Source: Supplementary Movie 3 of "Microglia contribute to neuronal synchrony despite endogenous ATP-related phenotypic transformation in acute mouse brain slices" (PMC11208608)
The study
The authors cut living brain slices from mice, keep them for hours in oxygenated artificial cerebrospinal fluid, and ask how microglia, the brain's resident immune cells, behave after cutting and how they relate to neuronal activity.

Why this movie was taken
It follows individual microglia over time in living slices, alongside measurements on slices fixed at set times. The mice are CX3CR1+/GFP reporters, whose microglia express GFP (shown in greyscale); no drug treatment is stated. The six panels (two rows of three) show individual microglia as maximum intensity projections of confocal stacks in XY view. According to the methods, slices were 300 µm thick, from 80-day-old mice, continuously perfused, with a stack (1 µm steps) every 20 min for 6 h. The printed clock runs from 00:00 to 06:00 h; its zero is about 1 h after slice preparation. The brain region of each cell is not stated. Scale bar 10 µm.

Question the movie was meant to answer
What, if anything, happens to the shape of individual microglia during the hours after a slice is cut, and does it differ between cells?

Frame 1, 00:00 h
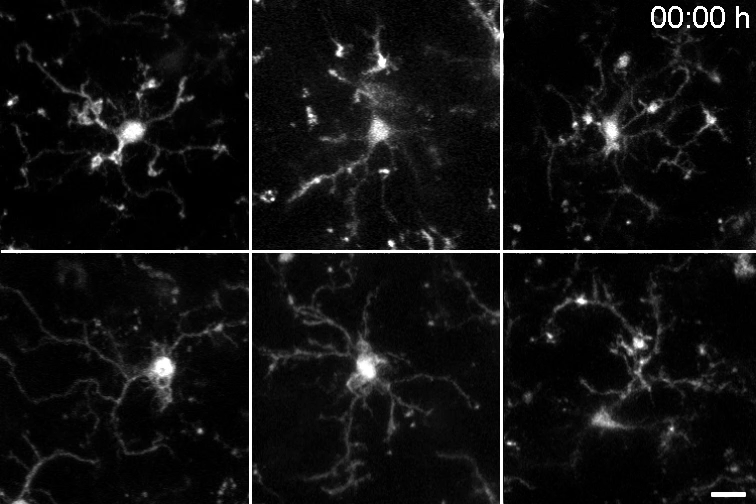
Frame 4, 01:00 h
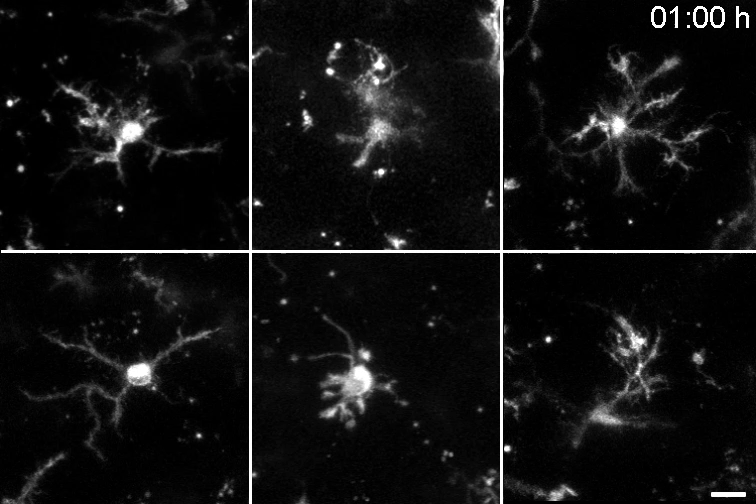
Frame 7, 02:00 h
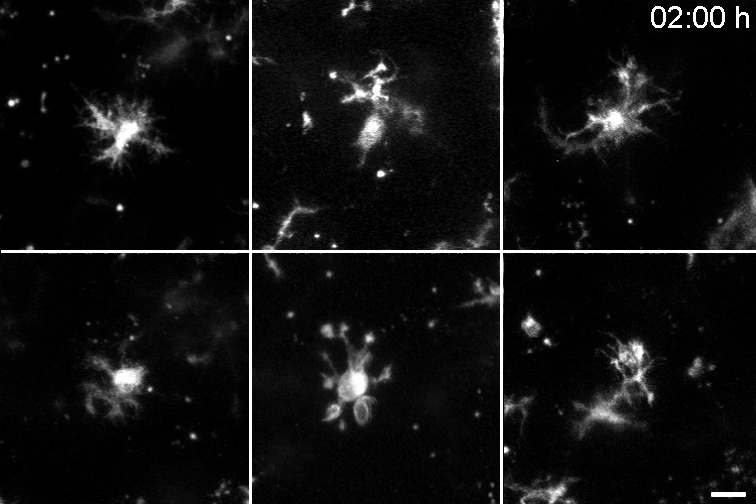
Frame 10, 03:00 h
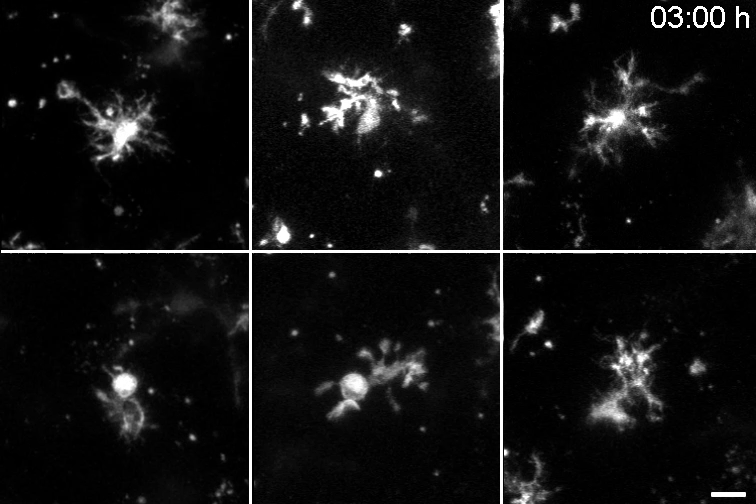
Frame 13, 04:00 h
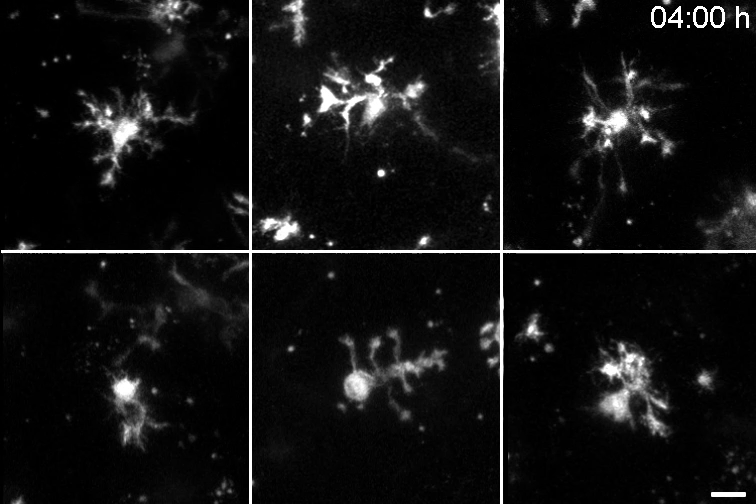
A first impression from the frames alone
Two somata start dimmer than their own branches and brighten as they move toward them, suggesting they rise toward the cut surface. Seen: in both cells the soma starts blurred and dim. The upper middle branches become far brighter than the soma by 02:20-03:40. Both somata then move sideways into the branches and look bright and sharp by about 05:00-05:20. Established: cytosolic GFP normally makes the thick soma at least as bright as thin arms, and scattering dims deeper objects. Inference: the branches formed nearer the slice face and the soma followed, so the lateral shift measured here would be only part of the true path. The notes treat soma movement in the projection and depth redirection separately; brightness may link them. Rising GFP expression, or bright branches that belong to an overlying cell, are alternatives.

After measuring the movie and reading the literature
Dim microglia bodies catch up with bright arms
In 2 of 6 filmed microglia the arms brighten until they match the cell body, which shifts toward them, and in 1 of those 2 the body also clearly brightens; this may be a top-down view of the climb to the cut surface that the paper already reports, but depth cannot be measured in this movie.

The test that would decide this, the depth of the two somata in the original stacks, cannot be run here, because Movie 3 is a flat view from above. Whether these cells rise is therefore untested.

What is seen is narrower than the first reader wrote. Neither soma starts dimmer than its arms as a whole: the soma/arm ratio is 2.15 and 2.84 in frame 1. In 2 of 6 cells it falls to about 1 by 03:00-04:00, mainly because the arms brighten. Both somata shift toward the arm cluster, by 7.1 and 8.9 µm. The soma itself clearly brightens in only 1 of the 2, the lower right cell: 1.59-fold, while 4 of 4 debris spots chosen without regard to constancy fall slightly. The upper middle soma sits near the display ceiling and has no usable control. Sharpening occurs at most in the lower right cell, late, as it rounds up. Of the other four cells, three somata are saturated and one does not brighten.

Two companion movies, one marked cell each, suggest what might be happening. In Movie 1 the side view shows bright arms near the surface and a dim soma that climbs about 6 µm and brightens about 2.6-fold. In Movie 2 a soma that hardly changes depth keeps its brightness while its arms grow toward the surface. That favours ascent over a general rise in GFP, but from one cell per case.

Several measurements count against the simple reading. The Movie 1 gradient is steeper than scattering alone should give. Its debris controls are few and disagree. Soma movement and brightness do not change together step by step in either Movie 3 cell. Arm brightening leads the soma in both Movie 3 cells but not in Movie 1. Thickening of arms and rounding of the soma, with no ascent, is nearly as likely for the lower right cell (40% against 50%) and slightly more likely for the upper middle cell (40% against 35%).

The biology is already in print. Fig. 1d-i, Fig. 3g and Supplementary Fig. 1a,c count cell bodies gathering in the top layer, and Fig. 1k shows a climbing cell. A recent lesion study reports that processes extend before the soma migrates (PMC13476746). What remains is a caution: paths measured in Movie 3 may be foreshortened, by an unknown amount.

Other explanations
1. Shape change without ascent: LR about 40%, UM about 40%. Retracting arms thicken and fill the optical resolution volume; the soma brightens as it rounds and takes in processes. For: early ratio loss is arm brightening before most soma movement; LR becomes compact and sharp at f16-17. Against: the single Movie 2 soma did not brighten during arm remodelling. It can also coexist with ascent.
2. Rising GFP expression: about 5%. Against: no soma rise in Movie 2 or in the lower middle cell. For: cannot be excluded in one cell.
3. Gain, focus or registration: LR about 5%, UM about 10%. LR: 4 of 4 unfiltered debris spots fall slightly, though their depth is unknown. UM: no qualifying control and two earlier dim references rise. LR black margins show registration shifts, but the soma moves within the registered frame.
4. Bright arms from an overlying cell: UM about 10%, LR under 5%. A stalk joins LR arms and soma from frame 1. In UM a continuous link is clear only from about f13, and a blurred haze beside the soma in f1-9 is unexplained.

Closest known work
PMC11208608 (opened, source): same preparation; surface-directed movement of arms and soma in side view and population counts. Differs: no brightness analysis, these two cells not singled out.
PMC13476746 (opened, keyword passages): in vivo two-photon imaging of microglia near a cortical laser lesion; states that process extension precedes cell body migration, that migrating cells form a leading process and retract others, and that 26% of cells migrate. Same arm-then-soma order; differs in lesion, 72 h scale, measured in 3D.
PMC11604457 (opened, keyword passages): branch and arbor loss over hours in acute slices; no surface migration in passages read.
PMC13365027 (opened, keyword passages): a subset of aged microglia with mobile somata in acute slices, unlike young; no surface climb in passages read.
PMC3398896 and PMC12782555: listed by search, not opened.
Left as new: only the brightness sequence in these 2 cells.

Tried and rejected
Automatic soma tracking (jumped to branches). Debris chosen for constancy (circular; repeated unfiltered, a check: LR 4 of 4 support, UM 0 spots, Movie 1 only 2 spots and divided). Edge width as depth measure (no consistent sharpening). Step-wise movement/brightness correlation (-0.03 LR, 0.05 UM, 0.44 Movie 1, none significant). Brightness as depth ruler (gradient too steep). Arms always lead the soma (fails in Movie 1). UM soma brightening (not claimed).

